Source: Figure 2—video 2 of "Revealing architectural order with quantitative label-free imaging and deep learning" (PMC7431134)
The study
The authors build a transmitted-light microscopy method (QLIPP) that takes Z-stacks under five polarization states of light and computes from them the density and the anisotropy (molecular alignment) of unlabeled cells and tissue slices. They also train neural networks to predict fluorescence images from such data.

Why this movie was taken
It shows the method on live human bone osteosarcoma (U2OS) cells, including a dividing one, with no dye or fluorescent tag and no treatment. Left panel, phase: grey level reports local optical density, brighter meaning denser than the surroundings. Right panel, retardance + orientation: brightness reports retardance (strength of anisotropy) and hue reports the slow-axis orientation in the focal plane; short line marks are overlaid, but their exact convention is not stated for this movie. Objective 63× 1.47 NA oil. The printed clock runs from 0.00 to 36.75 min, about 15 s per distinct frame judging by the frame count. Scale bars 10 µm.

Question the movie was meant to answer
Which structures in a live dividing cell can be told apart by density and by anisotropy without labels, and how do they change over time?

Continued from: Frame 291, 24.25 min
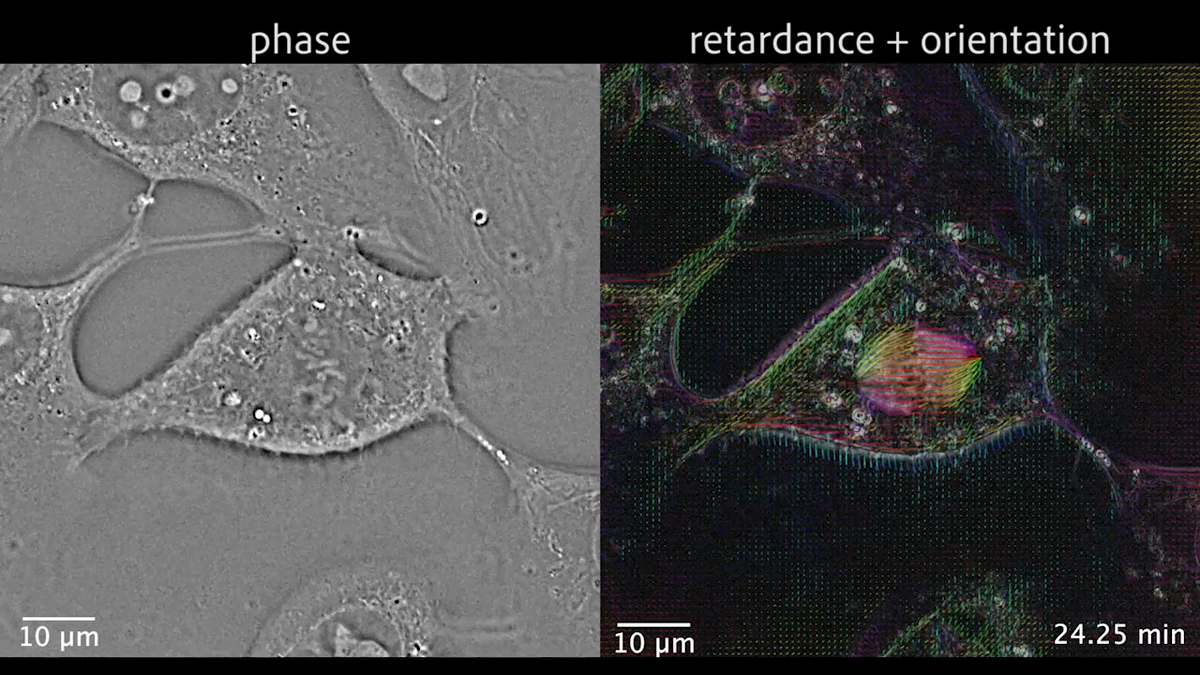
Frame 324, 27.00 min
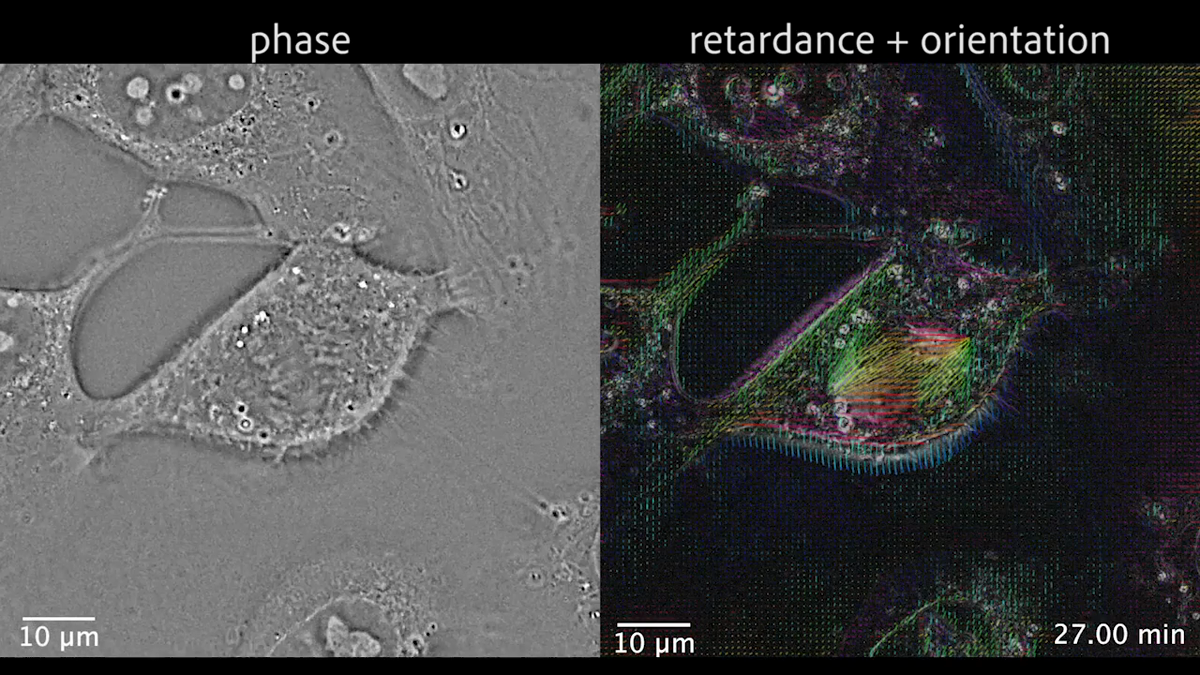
The cell enters anaphase about half a minute after losing its lower-right anchor. The chromosomes form one row at the equator through 26.25 min. At 26.5 min the row splits into two, and by 27.0 min slanted rods lie on either side of a clearing several micrometres wide, most likely sister chromatids moving apart. The spindle lengthens with them, from about 17 to 20.5 µm between 26.0 and 27.0 min, and its middle becomes less birefringent than its halves. This fits cohesin cleavage followed by pulling on kinetochores and sliding of microtubules between the poles, though none of these is reported directly here.

The strand linking the cell to a neighbouring process thins, still holds at 26.0 min, and has snapped by 26.25 min, leaving a tapered stump that recoils, so it was probably under tension. The cell's corner begins to pull in before the break, and the right margin changes from concave to smoothly convex. Fine threads, likely retraction fibres, fringe the new edge, while the aligned upper-left fibres keep that side anchored.

The spindle axis also tilts roughly 10°, right pole up and left pole down, mostly after 25.75 min. Changed cortical pulling after detachment could explain the tilt, but the timing is only a correlation.

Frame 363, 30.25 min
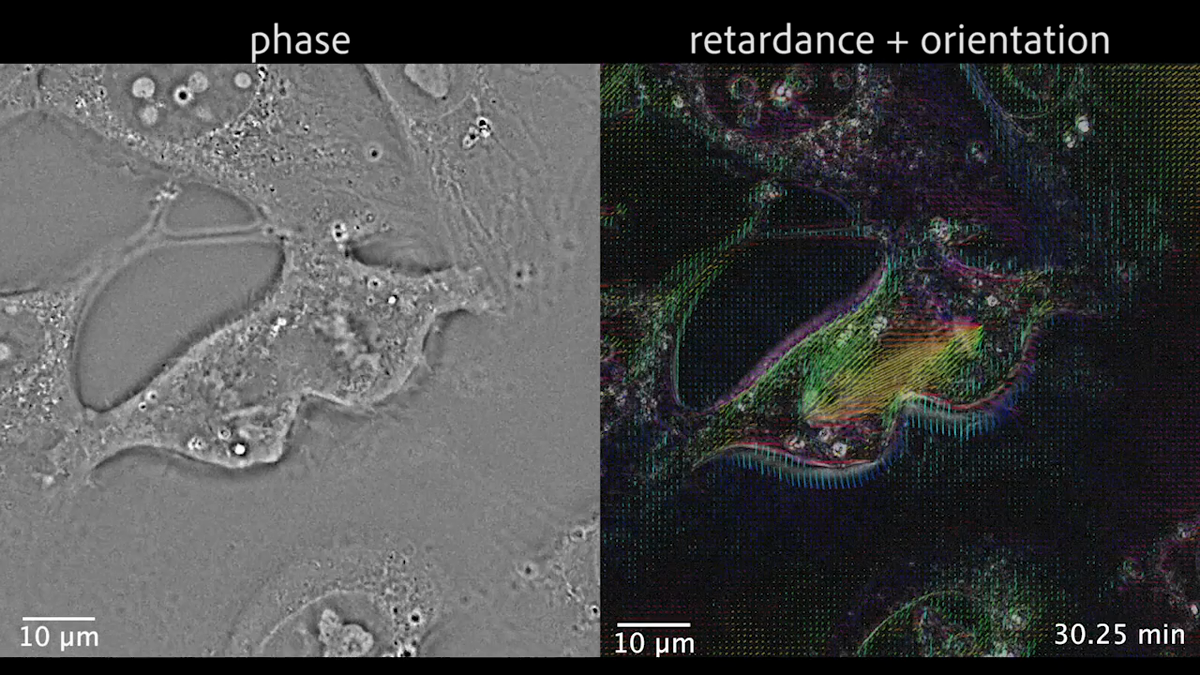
The cell completes anaphase separation of its chromosomes and starts to cleave. By 27.25–27.5 min two chromosome sets flank a smooth, organelle-free central zone, and by 30.25 min two irregular masses lie toward opposite poles. The spindle poles separate from about 20.5 to 28 µm, fastest before 28.5 min, and the axis tilts only about another 5°. Sliding of antiparallel microtubules and cortical pulling on the asters probably drive the poles apart.

Between the masses, the midzone stays aligned along the axis. Its retardance falls to a minimum near 28 min, then rises until by 30.25 min it matches the half-spindles, consistent with a central spindle being bundled as kinetochore and polar fibres shorten. Beside this midzone, the lower margin flattens by about 28.5 min and is notched by 29 min, reaching some 6 µm inward by 30.25 min. In other animal cells, the midzone and asters direct RhoA to assemble such an actomyosin furrow. Here it is strongly one-sided: the still-anchored upper-left side, with its persistent aligned fibres, bends only slightly. In HeLa cells, stronger adhesion lets the attached side of the furrow ingress less (PMC4949487), so adhesion may resist ingression here too.

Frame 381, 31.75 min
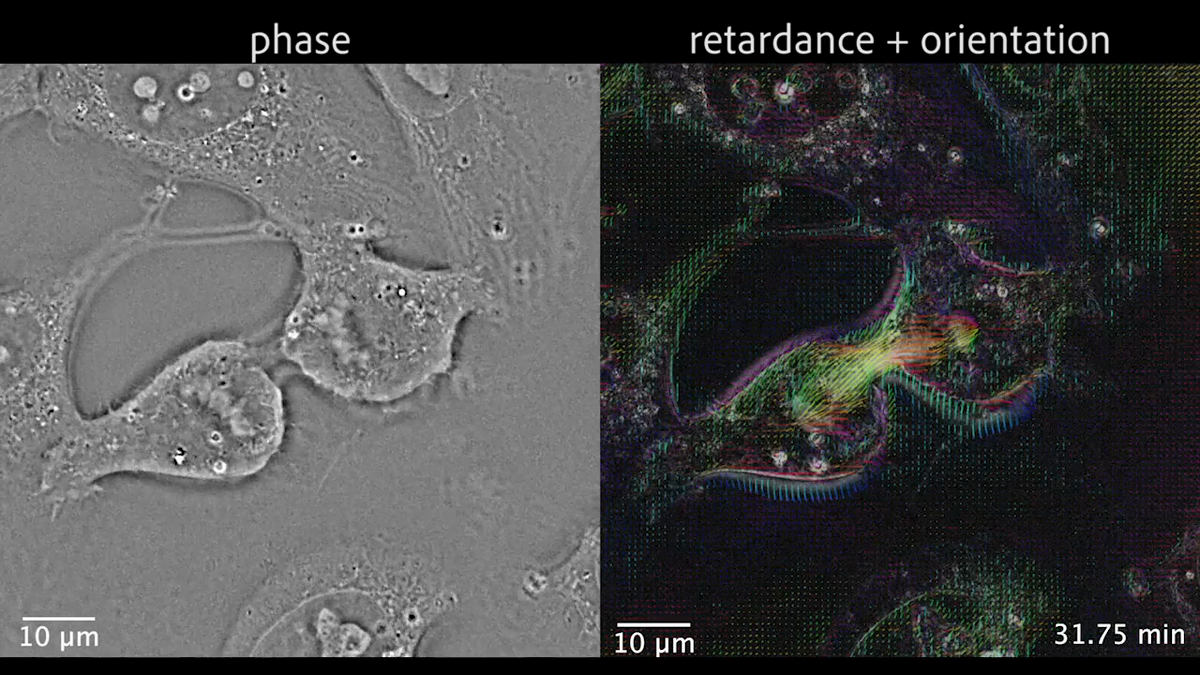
The cell is now in late cytokinesis, its furrow closing from both sides. The lower indentation keeps deepening, and from about 31.0 min the anchored upper-left margin also folds inward, so the neck narrows from roughly 14 to 4 µm in 1.5 min. Adhesion may have delayed that side, but did not prevent ingression. A contractile actomyosin ring, the usual driver in animal cells, probably powers this, although it is not resolved here.

The furrow gathers the central spindle's microtubules into one compact bundle: fibres that spanned a broad spindle now converge at the waist, where retardance is strongest, as expected when parallel filaments are packed together. The poles stay about 28 µm apart, so spindle elongation has largely stopped while constriction continues.

In phase, a separate dense chromosome mass lies in each forming daughter. A low-retardance gap now crosses the right half-spindle at its chromosome mass, consistent with chromatin interrupting the microtubules and polar fibres thinning. Both daughters bulge smoothly beside the neck but remain anchored at their outer ends.

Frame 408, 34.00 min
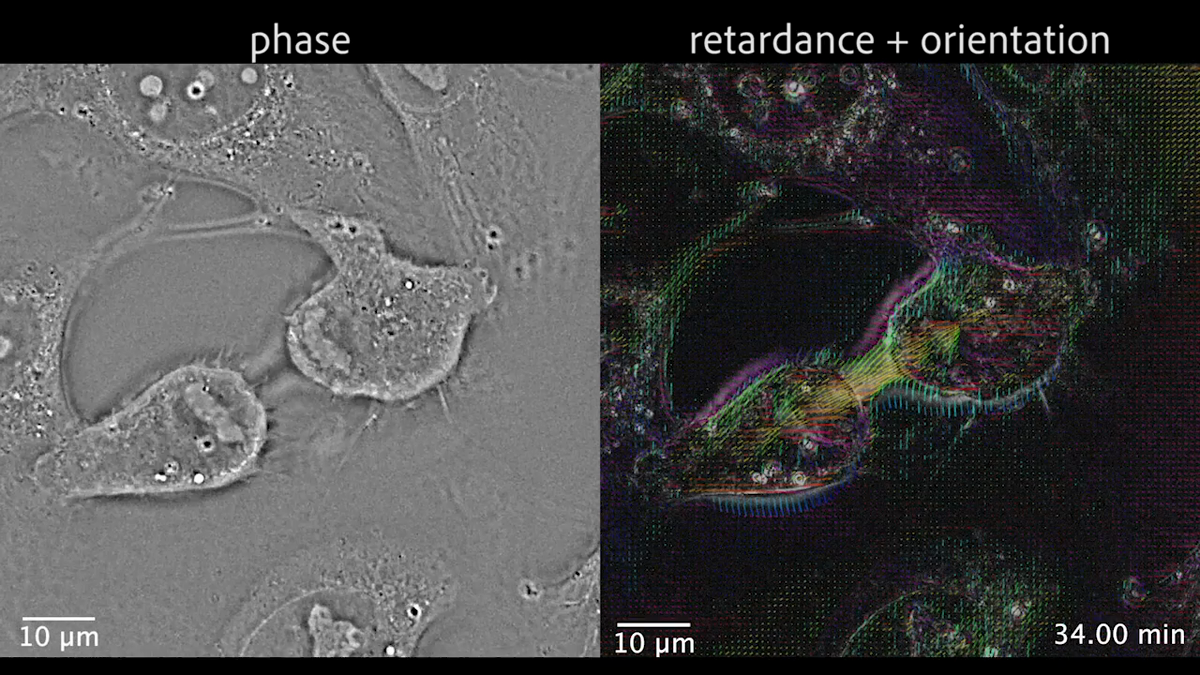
The cell has entered telophase, its furrow remodelling into a bridge between two daughters. Narrowing has slowed: the neck is still about 3–4 µm wide, but from about 32.5 min it stretches into a strand roughly 7 µm long as the daughters' facing margins round and draw back. Aligned fibres, probably the central spindle's antiparallel microtubules, run straight along it. Retardance fades in the left daughter's half-spindle and remains highest in the bridge, suggesting that polar microtubules shorten or disassemble while bundled ones persist. A small fan still marks the right pole. No dense midbody is resolved, and the daughters remain connected.

The separated chromosomes consolidate from patchy masses into smoother, compact bars, curved in the right daughter, consistent with telophase clustering before nuclear envelopes re-form; no envelope is visible yet.

The right daughter's upper-left margin retracts by several micrometres, narrowing its upper attachment. Threads fringe both daughters, probably retraction fibres, so adhesion remains while the cell bodies round.

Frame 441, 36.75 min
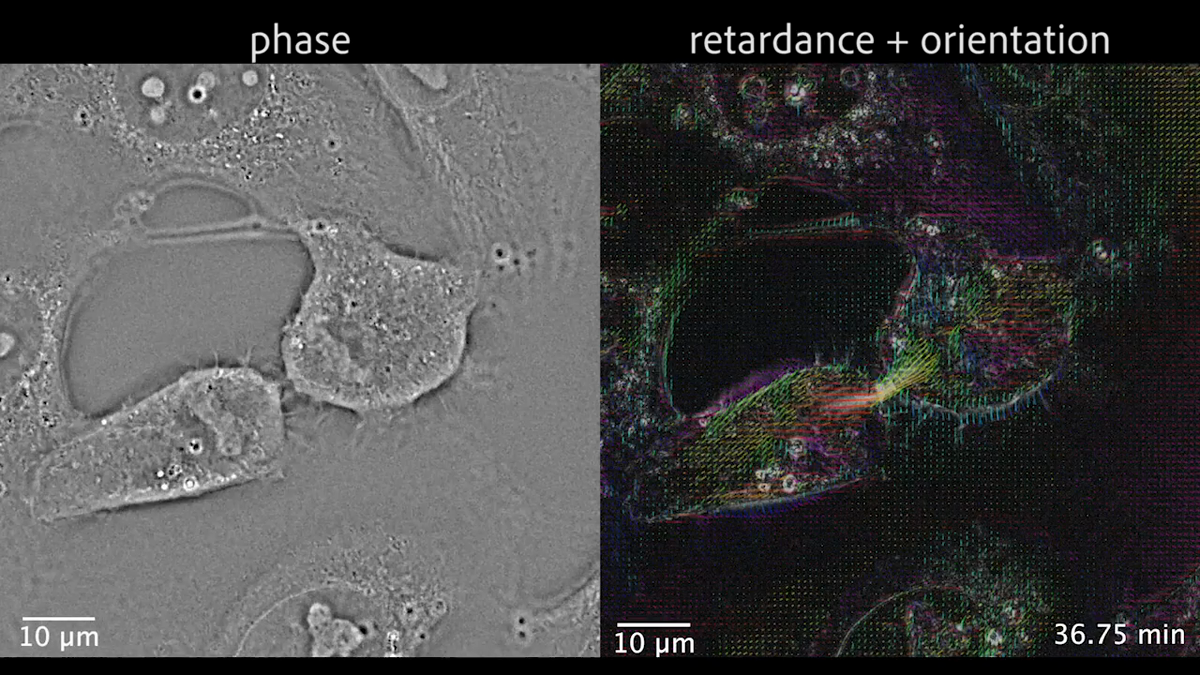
The daughters are beginning to respread while still joined by a compact bridge, so the movie ends in telophase before any visible abscission. Their facing margins approach, mostly by 35.25 min, and the exposed bridge shortens from about 6 to 1–2 µm, reversing its earlier stretching. Its waist narrows to about 2 µm, yet retardance stays high there and aligned fibres splay into both daughters, most likely central-spindle microtubules compacted by the furrow. The halves now meet at an angle, probably because the moving daughters bend the bundle. No dense midbody is resolved.

From about 35.75 min the left daughter's rounded end extends into corners, becoming squared by 36.75 min, and the right daughter's upper attachment broadens. Renewed adhesion and actin-driven protrusion probably flatten both; fading anisotropy along their margins fits shallower edges.

The chromosome masses look broader and less distinct, perhaps early decondensation, although focus could contribute; neither envelopes nor nucleoli are evident.

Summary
A U2OS cell divides while still partly attached: microtubules segregate the chromosomes, and a furrow, probably actomyosin, then splits the cytoplasm. At 0.00 min the cell is probably in prophase, with an irregular nucleolus inside a visible nuclear rim and two small asters about 25 µm apart. The rim breaks by 3–4 min as the asters sharpen and close to 17–18 µm on opposite sides. A bipolar spindle appears between about 5.5 and 6.25 min, partly through a focus change, while the nucleolus disperses and chromosome rods become visible. The chromosomes gather toward the equator by 10.75 min and form a ragged band by 15.5 min, probably through kinetochore attachment and motor forces. The spindle keeps a length of 17–19 µm but turns repeatedly, most quickly just before 20 min. Anaphase begins at about 26.5 min: one chromosome row becomes two, and the poles separate from 17 to 28 µm by 30 min. A furrow notches the lower margin by 29 min and narrows the neck to about 4 µm by 31.75 min. By 36.75 min two daughters are respreading, joined by a bridge of aligned fibres, before any visible abscission.

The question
The movie answers it partly: clearly for major structures, less so for molecular identity and exact stages. Density separates nucleoli, vesicles, the nuclear rim, chromosomes and cell edges (0.00, 10.75 and 30.25 min). Anisotropy reveals the asters (0.00–4.75 min), the spindle and its fibre directions, nearly invisible in phase (10.75 and 17.75 min), the central spindle (30.25 min), the bridge (36.75 min) and probable stress fibres. Vesicles and edges appear in both. Chromosomes have little alignment of their own but probably interrupt the spindle as a low-retardance stripe. Over time, the nucleolus disperses, chromosomes resolve, align and separate, while aligned fibres assemble, elongate and compact. Early chromosome condensation is hard to see, a focus change at 5.75 min coincides with spindle appearance, and no label confirms identities.

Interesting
1. The spindle turned about 25–30° between 17.75 and 20.5 min with little change in length. Cortical dynein pulling on astral microtubules could orient it, guided by adhesions or by the spindle and chromosomes themselves (PMC7521479). I am fairly sure of the rotation, unsure of the cause. Test: dynein or LGN depletion on micropatterned adhesions.

2. The lower-right strand snapped between 26.0 and 26.25 min, as the spindle was tilting, and sister chromosomes began separating at 26.5 min. Released tension might shift cortical pulling, or anaphase may simply have followed by coincidence. Confidence in a link is low, from one cell. Test: laser-cut attachments in metaphase, with a securin or cyclin B reporter.

3. The furrow began on the free lower side, about two minutes before the anchored upper-left side folded in. Adhesion or stress fibres could resist ingression, as adhesion does on the attached side of HeLa furrows (PMC4949487), but an off-centre spindle could bias RhoA instead. I am confident of the asymmetry, moderately so of adhesion's role. Test: image RhoA and myosin on one-sided adhesive patterns, or locally release adhesion.

